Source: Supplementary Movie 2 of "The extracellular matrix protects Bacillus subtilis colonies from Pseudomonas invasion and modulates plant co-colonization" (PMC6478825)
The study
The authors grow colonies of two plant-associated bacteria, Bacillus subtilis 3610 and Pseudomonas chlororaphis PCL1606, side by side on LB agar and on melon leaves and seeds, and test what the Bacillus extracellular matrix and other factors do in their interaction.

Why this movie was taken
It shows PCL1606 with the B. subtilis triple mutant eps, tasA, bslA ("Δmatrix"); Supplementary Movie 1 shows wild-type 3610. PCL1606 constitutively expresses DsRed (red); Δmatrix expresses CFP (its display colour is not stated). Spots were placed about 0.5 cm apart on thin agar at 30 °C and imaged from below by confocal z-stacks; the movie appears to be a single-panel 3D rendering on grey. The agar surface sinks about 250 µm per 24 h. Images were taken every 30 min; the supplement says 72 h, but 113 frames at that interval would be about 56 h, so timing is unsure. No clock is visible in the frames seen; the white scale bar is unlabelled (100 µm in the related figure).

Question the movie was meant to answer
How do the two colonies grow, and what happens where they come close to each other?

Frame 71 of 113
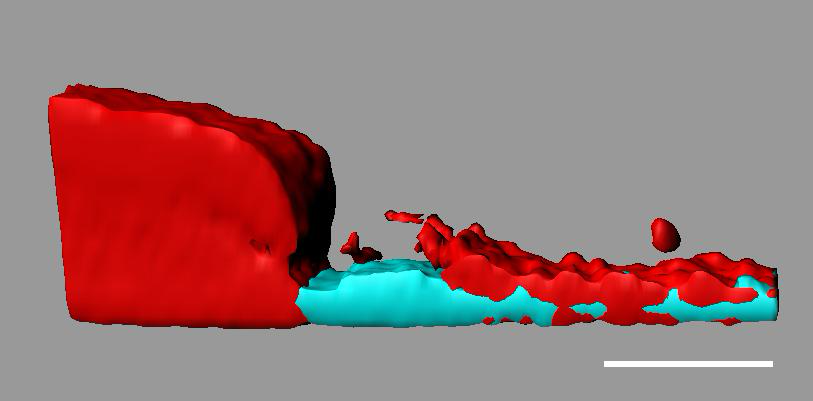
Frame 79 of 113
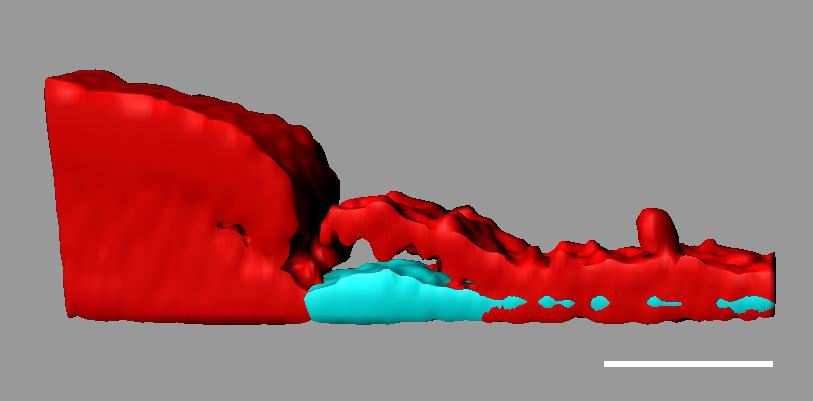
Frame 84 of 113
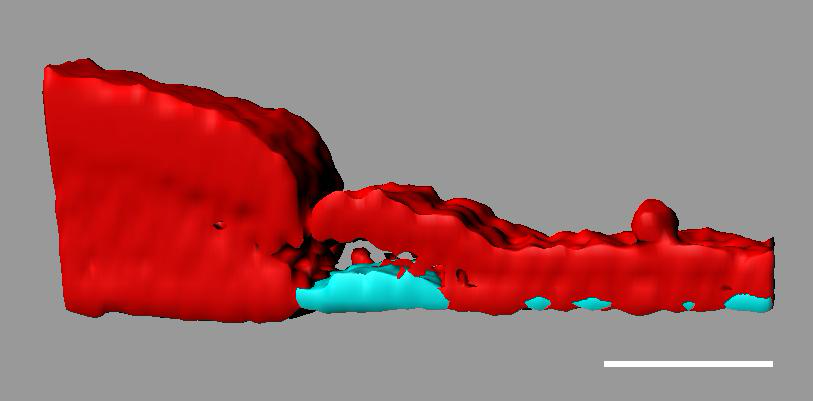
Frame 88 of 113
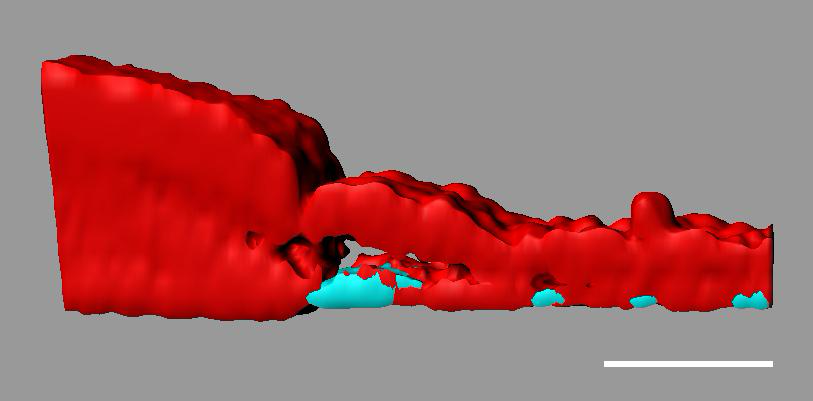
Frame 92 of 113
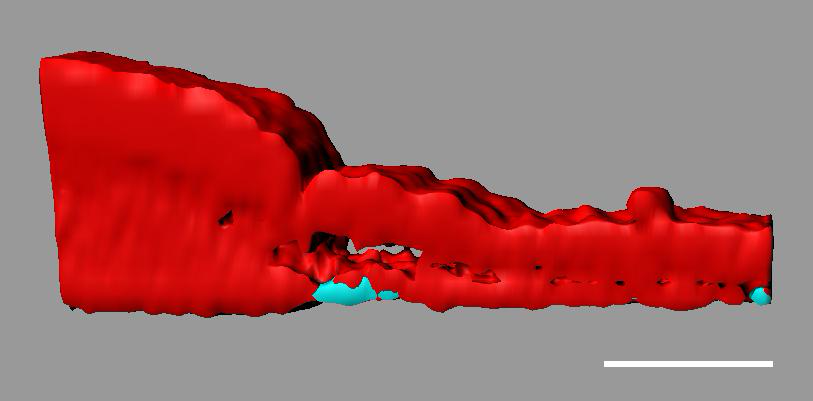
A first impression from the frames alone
Separate hovering Pseudomonas clumps lie at a similar height, suggesting an unseen upper surface well above the CFP layer. Frames: a round DsRed nodule appears detached above the far cover at frame 68. At frame 71 a strip and clump appear above the mound. By eye the nodule and strip are both about 55-65 µm above the agar (100 µm bar), while CFP reaches only about 40 µm on the mound and less farther out. DsRed later fills the space below them, so nodule and arch join the cover. Inference: cells were probably collecting on a real but unlabelled surface, such as a liquid-air interface, or on a thick layer of Bacillus too dim to render. The Bacillus layer, or its liquid, may therefore be much deeper than the CFP suggests, and the 'roof' may be a pellicle-like layer at the air interface, where oxygen is highest.

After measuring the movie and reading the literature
Floating Pseudomonas clumps suggest unseen Bacillus layer
In one movie, a few red Pseudomonas clumps appear to float above a matrix-less Bacillus colony, which suggests that the cyan signal does not show the colony's full height, although no test of the true surface was possible.

The tests that would decide this, reflection imaging, raw z-profiles and a second mutant movie, could not be run. The one ceiling test I could make came out against: the red cover rises from about 62 to 140 px without a plateau.

The observation stands. As Pseudomonas chlororaphis takes over a matrix-less Bacillus subtilis colony, one red nodule appears at frame 67, is a separate object in 7 of 7 frames to 73, then joins the cover. Its top is at 104-109 px, against 64-72 px for the cover beneath; it clears the rear silhouette by 6-18 px in frames 68-70, so perspective cannot explain it. Clumps over the mound reach 109-120 px, against 67-76 px for the CFP mound. Lower clumps are also visible, and tilt blurs heights by about 25 px, so a shared level is weakly supported. Microns are unsafe because front speeds do not fit a 100 um bar well.

While detached, the nodule widened from 25 to 41 px; its bottom descended (-2.9 +/- 0.6 px/frame) and its top did not rise (-0.23 +/- 0.49). This could mean a limit from above, or sinking while growing. Over frames 68-84 the top rises 0.74 +/- 0.15 px/frame, so any pinning is brief. The volume proxy, 0.8 doublings/h, is compatible with division.

What holds it up? Bacillus material below the rendering threshold is my best answer (about 55%). CFP shows a bright rim and dim interior before contact, and the authors report CFP loss linked to sporulation with unchanged bulk counts. But cyan at the right edge thins from about 80 to 31 px and then recovers to 56 px as the bump moves left, which real fluid displacement also explains. The dark seam runs into the pure Pseudomonas block, as does a dark zone in the published side view, so rendered gaps may be dim cells. An air-surface limit is inferred (about 30%); a pellicle is not shown.

The wild-type movie has no detached pieces in 52 frames, one movie against one.

The paper names the spot-colonies and shows a spot, nodule and raised sheet in Fig. 3b, d. Under-reporting by fluorescent proteins in biofilms is known. What is left is a measured caution, from one nodule, that the cyan rendering may not mark the colony's top.

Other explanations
1. Threshold only: clumps are bright parts of a continuous dim DsRed population (about 30%). For: Imaris surfaces from unstated settings; the dark seam continues inside the original PCL1606 block and the published side view has a dark middle zone in PCL1606 itself, so gaps need not be empty. Against: the Fig. 3b spot is discrete and the bottom edge descends over frames. Not excluded; it overlaps with the main reading, because it too puts cells above the rendered CFP.
2. Free liquid with a pellicle at its air interface (about 10%). For: top does not rise in 68-73; MRI shows wetter, less compact delta-matrix colonies; fluid films on B. subtilis swarms exist. Against: nodule stays in place and is ball-like; lower clumps; no plateau.
3. Perspective bump (under 5%): clear gap to the rear silhouette in frames 68-70.
4. Noise, dust or stack-top limit (under 5%): persists, grows, joins; PCL1606 block rendered above 220 px.

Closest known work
Nearest: PMC6478825 (source; read in passages and figures). Same: spot-colonies, CFP loss, the raised sheet in Fig. 3b, d. Left as new: only the measured detachment and growth of one nodule above the rendered CFP.
PMC6037777 (passages opened): GFP and mCherry stop tracking E. coli biofilm mass as oxygen falls. Same general caution; different system, no invader.
PMC10623331 (passages opened): oxygen need of GFP-type reporters in P. aeruginosa.
PMC5822344 (passages opened): E. coli microcolonies raft at an air-liquid interface, but they move and grow by aggregation.
PMC4613199 (passages opened): fluid film at the top of B. subtilis swarms; no invader.
PMC8333196 (passages opened): PCL1606 with B. amyloliquefaciens; no vertical invasion in the passages found.
PMC10100999 (passages opened): Tse1 and sporulation; no spot height found.
PMC9529924 (not opened; abstract opening only): mixed B. subtilis-P. aeruginosa swarms.

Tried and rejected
Perspective bump, noise and stack-top clipping: rejected. Ceiling as a plateau in cover height: looked for, not found. Fixed top beyond frame 73: not upheld, it rises 0.74 px/frame over 68-84. Cyan mound height after frame 69 and red tip positions in a check were contaminated by edge pixels; the first is not used, the second was re-measured in a check. Reflection and raw-stack tests could not be run.

